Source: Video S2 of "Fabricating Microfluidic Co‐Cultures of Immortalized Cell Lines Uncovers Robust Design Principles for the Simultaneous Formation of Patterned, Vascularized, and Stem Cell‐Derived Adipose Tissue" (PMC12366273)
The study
The authors co-culture two hTERT-immortalised human cell lines, aortic endothelial cells and adipose-derived mesenchymal stem cells, in 2D and in 3D hydrogels inside microfluidic devices, as part of work on engineering vascular and adipose tissue.

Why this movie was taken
It follows the 3D co-culture after seeding. The cells are mixed 1:1, suspended in fibrin hydrogel at 13 million total cells per mL, and kept in complete vascular cell medium. Left panel: GFP fluorescence, carried only by the endothelial cells. Right panel: brightfield, in which the unlabelled stem cells can also be seen. The device has pillars between the gel compartment and the media channels; medium is changed every 2–3 days. In-incubator microscope, 10X objective, one image every 30 min over a culture described as 7 days; about 275 frames, no printed clock, so exact start and end times are unsure. Field of view 1.33 × 1.33 mm.

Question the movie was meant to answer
How do the shape and arrangement of the endothelial cells in the gel change over the culture, and when?

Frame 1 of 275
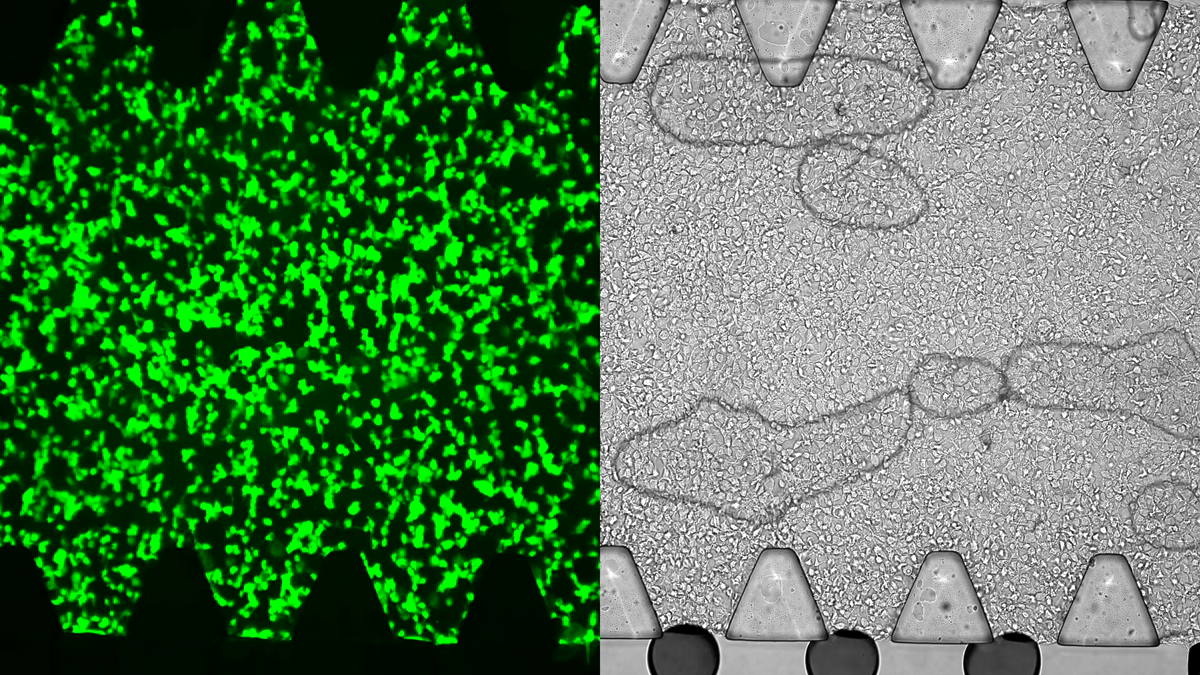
The endothelial cells have not yet built any connected structure: they sit through the fibrin as single rounded or stubby cells and small irregular clumps, much as mixing and gelling would have left them. GFP marks only these cells. The stem cells are visible only in brightfield, within a dense population of small, compact or slightly angular cells that fills the gel up to and between the pillars. A few endothelial cells carry thin, very faint processes, so they may just be starting to grip the fibrin, but the great majority are rounded, which fits imaging that began soon after gelling. Some clumps may be cells overlapping at different depths rather than joined cells.

Fibrin is the provisional matrix of wounds. In other fibrin co-cultures with adipose stem cells, blocking plasmin-driven fibrinolysis impairs network formation, and the stem cells secrete VEGF (PMC5809876). In a comparable fibrin chip, endothelial cells alone made aggregates, whereas co-cultures linked through VE-cadherin into interconnected, lumen-containing networks by day 6; adipose stem cells also took up pericyte-like positions, though less than marrow cells did (PMC8861308). Medium reaches both cell types from the channels past the pillars.

The movie tests whether and when these scattered cells elongate and join, and whether any network persists, prunes or collapses as two contractile, crowded populations share the gel. GFP can show cords, but not by itself prove perfusable lumens.

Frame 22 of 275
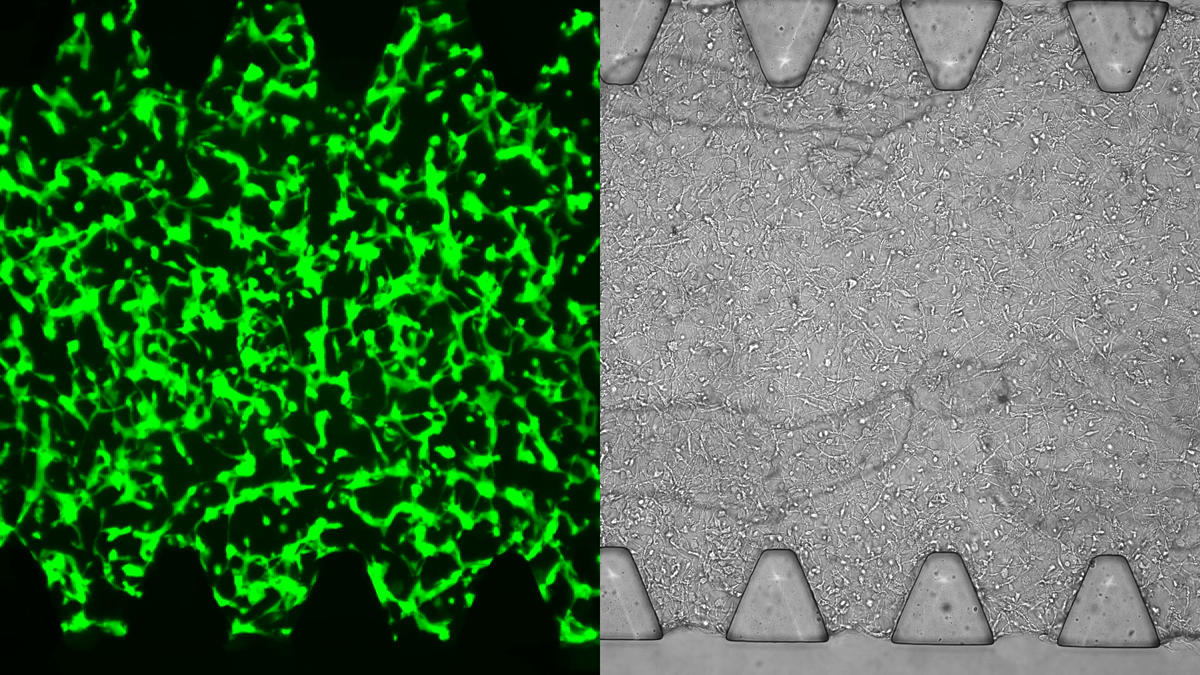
Over about 10 hours the endothelial cells have gone from scattered singles to many separate, branching pieces, not yet one network. Fine processes multiply over the first 3 to 4 hours while most bodies stay compact. The cells then lengthen and merge into stubby cords, and by the end thicker, multicellular-looking cords and thin bridges surround widening GFP-free gaps. Counting only well-lit contacts, the GFP areas fall from about 310 pieces to 180, and the largest still holds only about a sixth of the area. Division is unlikely to explain this in so short a time. The same cells are probably extending protrusions through fibrin, pulling on its fibres and neighbours, and holding contacts through VE-cadherin, so that gathering into cords empties the spaces between.

Brightfield shows many cells turning spindle-shaped across the gel from the first hours, so the stem cells are probably spreading too and occupying the gaps. Some endothelial cells remain round and isolated, and many cords still end blindly or may only overlap in depth; lumens cannot be judged.

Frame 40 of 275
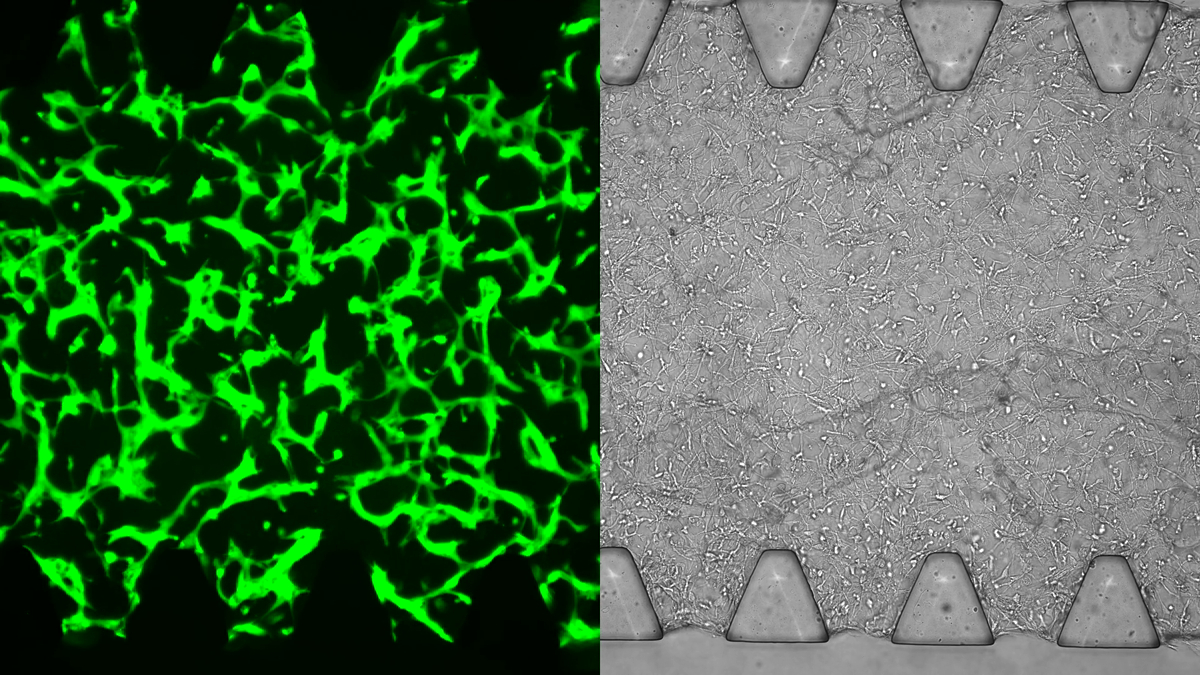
The endothelial cells are now thickening their cords and gathering loose cells into them, while the separate pieces begin to link. Over about 9 hours, many small singles and short spurs disappear, and the remaining cords become fewer, thicker and smoother, meeting at broad junctions around larger GFP-free gaps. Most of this happens in the first 4 to 5 hours, when the number of separate pieces falls from about 180 to 100; by the end about 75 remain. Well-lit enclosed loops roughly double in number, yet the largest connected piece holds only about a third of the GFP area. The main cords and several loops meanwhile keep their positions and straighten and fill out, while some thin bridges thin or break.

Cells held together by junctions are probably pulling neighbours into the cords by actomyosin tension, while weakly anchored links give way. Some of the lost fragments may have died instead of joining; GFP cannot separate the two. The gel stays attached around the pillars, so local rearrangement explains the widening gaps better than bulk shrinkage.

In brightfield the gaps are not empty: elongated cells fill them, probably mostly stem cells, which may be stiffening the fibrin and supplying growth factors. Several cords still end blindly, and lumens remain unproven.

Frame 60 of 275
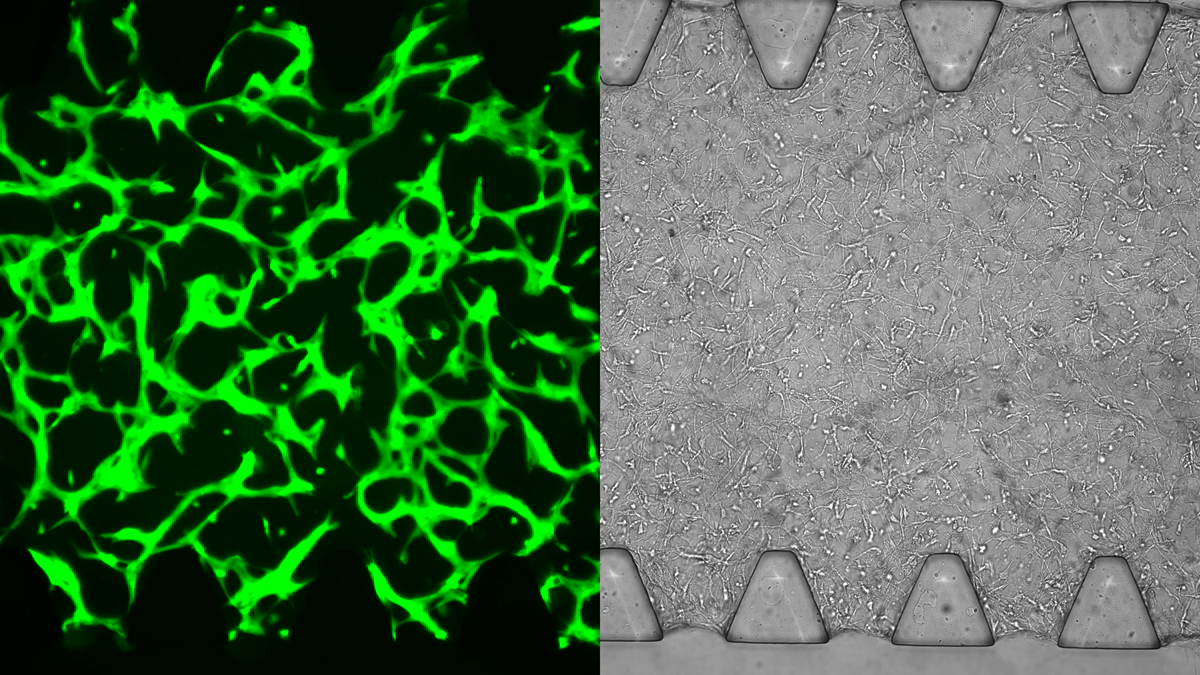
The endothelial cells join their separate pieces into a network that spans the field. Over about 10 hours the largest connected piece grows from roughly a third of the GFP area to about 95% when well-lit contacts are counted. A stricter count, ignoring faint contacts, still finds two big halves, joined by weak links. The number of enclosed loops about doubles. The main junctions stay recognisable while ragged spurs are drawn in, small fragments become fewer, and corners fill to leave rounder GFP-free gaps. This goes on steadily, with neighbouring cords closing short distances. Contractile cells coupled through junctions probably shorten exposed edges and pull side branches into neighbouring cords.

Near the centre, a hooked, blind-ended segment shortens its two arms and broadens. By the end one arm reaches the cord above it and its base meets a strand below, so it is becoming a junction; it neither dies nor disappears. Several thin cross-links survive, so pruning is selective. Connection is still incomplete, with blind ends bordering a central corridor.

The gel stays between the pillars and spindle-shaped cells persist in brightfield, arguing against bulk collapse. The rounded gaps are spaces between cords, not vessel lumens.

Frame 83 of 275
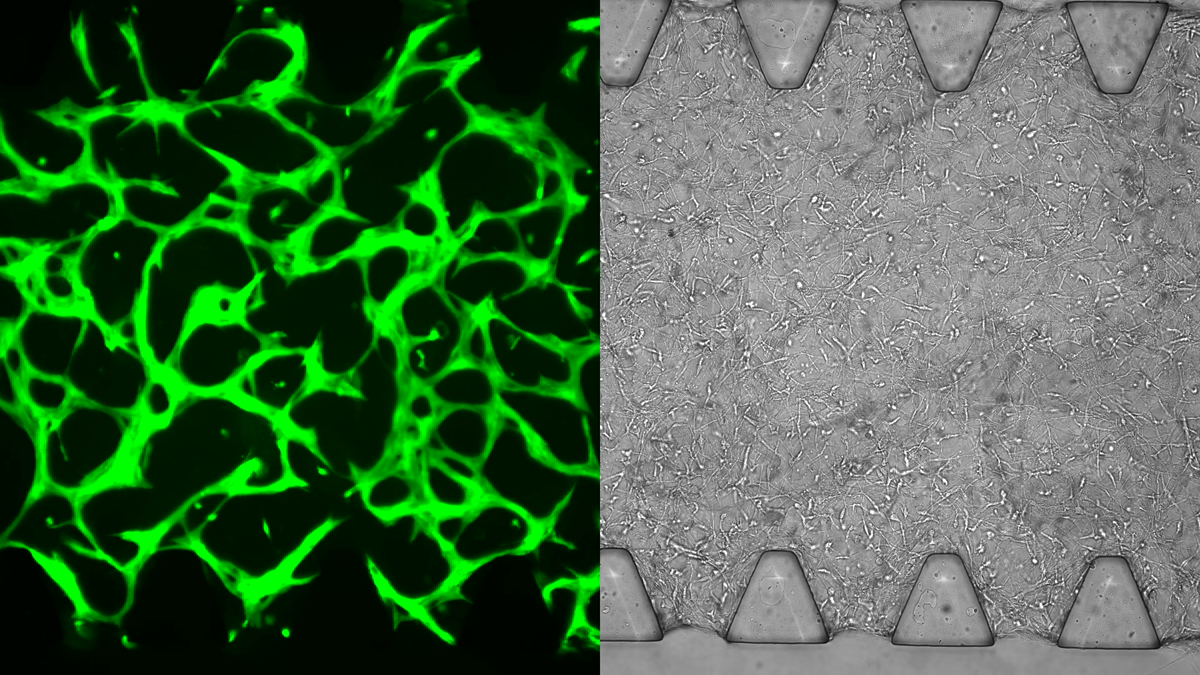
The endothelial cells tie the two halves of their network together by throwing thin bridges across the central corridor. From the left-hand cords a pointed process crosses and touches the central column within about the first 5 hours, and stays. Lower down, a second process lengthens gradually and reaches the column's foot near the end. By a strict count, the largest connected piece rises from about half to about 90% of the GFP area. Both bridges are still fine, and contact at one depth is not proof of a junction.

Elsewhere over this 11.5 hours, a tall, nearly blind-ended cord left of centre joins the cord above it, giving one smooth arch around a large gap. The opening in the central clump shrinks to about a quarter of its area, so cells there are probably zippering along shared contacts. A ragged bar beside the clump changes hands: its thread to the cord on one side thins and parts, while the bar becomes fixed to the clump's tip. A ring-like hook nearby opens into a spur and is drawn in, as is a spike inside a large gap. Tension along coupled cells fits all of these.

Near the upper pillars, a strand lengthens to meet the main network, a possible link toward the medium channel. Spindle-shaped cells persist in brightfield and the gel holds its position, again favouring local remodelling. The shrinking openings are gaps between cords, so they say nothing about lumens.

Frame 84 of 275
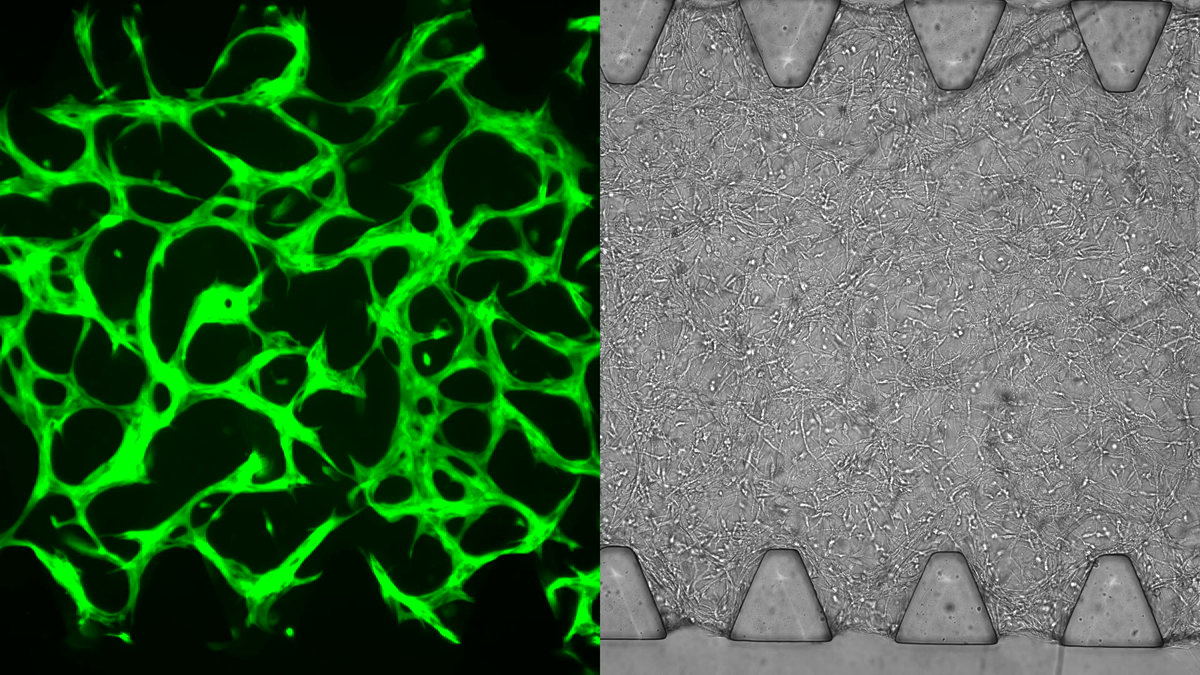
The endothelial cells keep the same network across this single nominal 30-minute step, but several tips have reached partners. Near the lower pillars, a blind-ended strand now reaches almost to, or touches, the central column through a thin tip. In the upper-left loop, a process that ended blindly now spans the gap to the facing cord as a fine cross-link. The two bridges already crossing the central corridor persist and remain thin. Leading cells are probably probing the fibrin ahead of the thicker cord, though contact at one depth is not proof of a junction.

The small hole in the central clump also looks clearly tighter.

These differences need caution: sharper fibrous texture in the cords and spindle cells in brightfield, with a small shift of the field and loose cells blurring, indicates refocusing, perhaps after a medium change. The total change equals about 3 hours of the preceding pace, so an unrecorded pause is likely, though refocusing contributes to it. The apparent gain in stem-cell elongation is therefore not evidence of a sudden response to fresh medium.

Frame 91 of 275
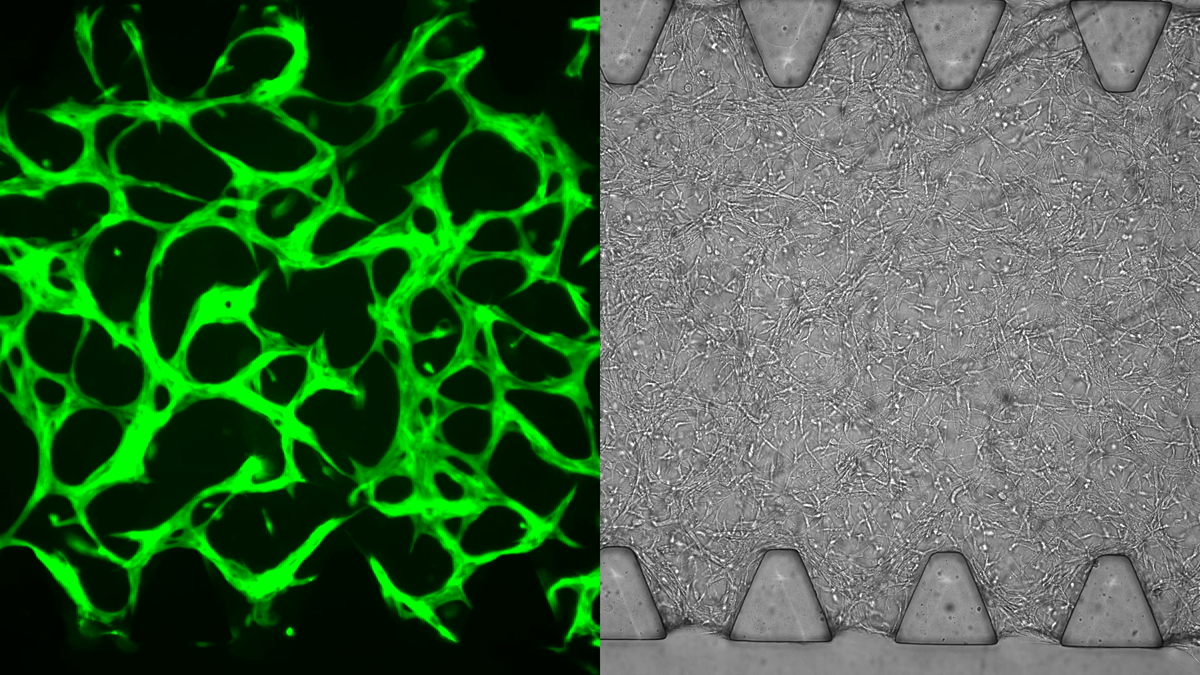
The endothelial cells mostly hold their network steady over about 3.5 hours, with only slow fine-tuning at its edges. Main cords, junctions and large GFP-free gaps keep their places. The pinhole in the central clump loses roughly 40% of its area, gradually, so cells around it are probably still spreading along shared borders. Two lone cells or fragments, one in a small loop left of the corridor and one in the oval loop of the central column, drift toward their loops' walls, the first also becoming thinner. They may be crawling toward their neighbours, though retraction or a depth change could look similar.

The fine processes reaching across the central corridor persist but do not thicken into a cord. Touching tips, if they do touch, have therefore not yet recruited visibly more cells, and the near-contact noted earlier remains unproven as a junction.

In brightfield, spindle-shaped cells stay dense and the gel keeps its position. If the medium was just changed, it brought no visible burst of sprouting or collapse within this interval.

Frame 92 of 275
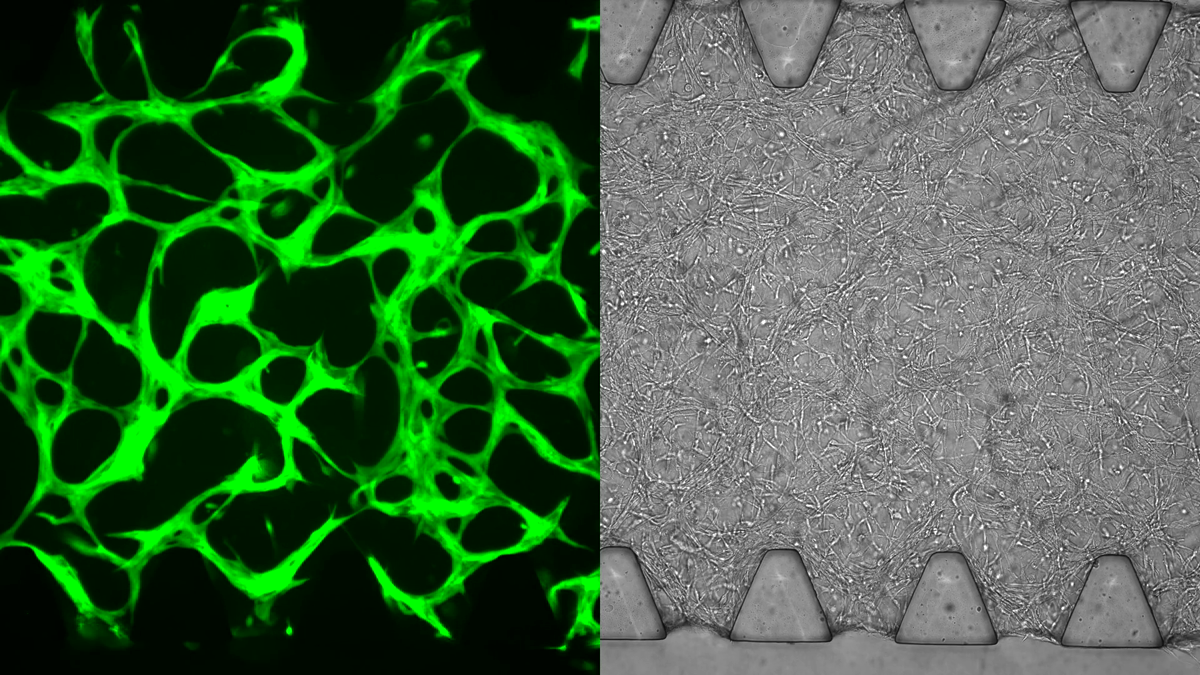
The endothelial cells keep the same overall network in this nominal 30 minutes, but several of its weak contacts look firmer. The pinhole in the central clump shrinks to a dot as surrounding cells probably spread along their shared border. The clump's ragged end draws into a pointed process that now meets, or overlaps, the spur descending from the arch above, which could begin closing that large gap.

Across the central corridor, the slender middle link looks fuller. The strand near the lower pillars also has a more substantial tip where it reaches the central column, and it puts out fresh fine spikes. These links may be starting to recruit cells or membrane, unlike in the previous interval. The lone cell in the small left-hand loop is reduced to a stub at the wall, and the one in the central column's oval loop now lies against its wall; both are consistent with joining or retracting.

Spindle-shaped cells and the gel remain in place in brightfield. The network changes as much here as in 3 to 4 hours of its surrounding slow drift, with no shift of the field and little change of focus, so an unrecorded pause is more likely than a sudden burst of activity.

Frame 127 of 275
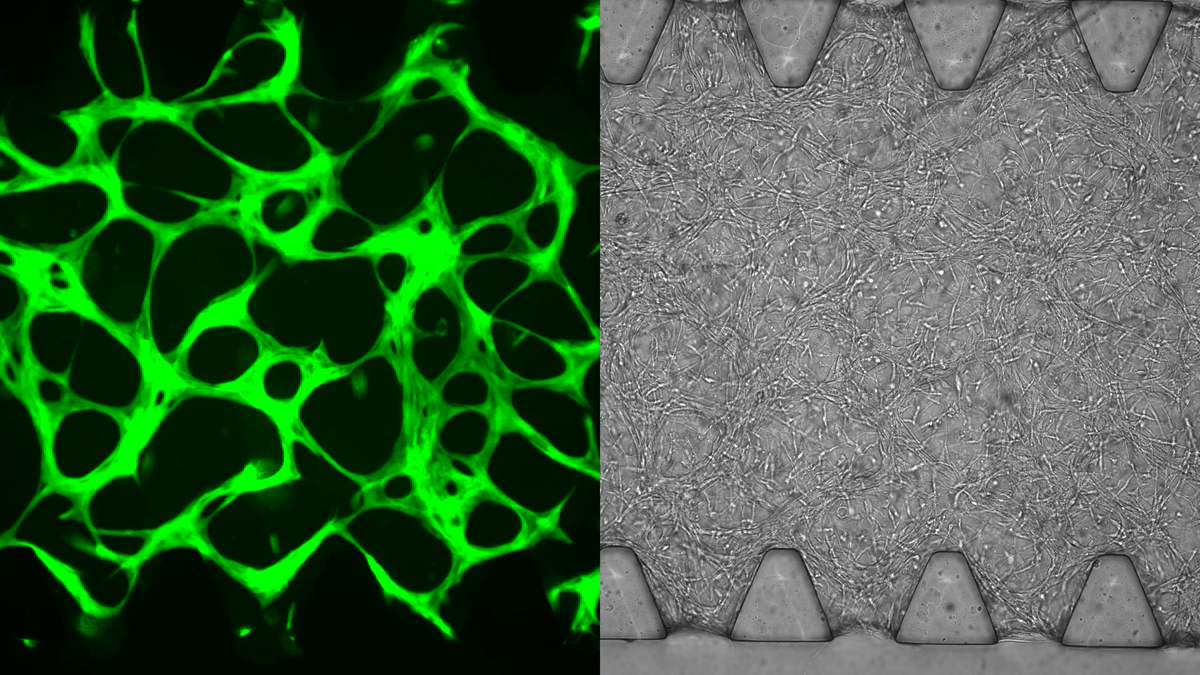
The endothelial cells are turning some tentative contacts into load-bearing links and letting others thin, while the network's overall layout stays put for about 17.5 hours. The last dot of the central clump's pinhole is gone within about 2 hours, and the clump then narrows to a point whose fine strand keeps contact with, or overlaps, the arch above. Over the first 6 to 8 hours, the middle link across the corridor loses its ragged fingers and becomes a smooth, curved bridge to the central column. The strand near the lower pillars blends into a continuous arch there, and a fine filament from it to the next cord thickens into a second link. These links have lasted, supporting recruitment over a passing focus effect.

The opposite happens elsewhere. The cross-link in the upper-left loop thins steadily from one end, and a link beside the upper pillars fades to a thread. The two lone cells are absorbed into their loops' walls within hours, while a hook in the oval loop loses most of the stalk joining it to the column. Coupled cells probably tighten free edges under actomyosin tension, so the smallest openings shrink while larger round ones persist.

In brightfield, spindle cells look longer and lie in curved bundles, probably stem cells aligning along tension or remodelled fibrin, though focus may contribute.

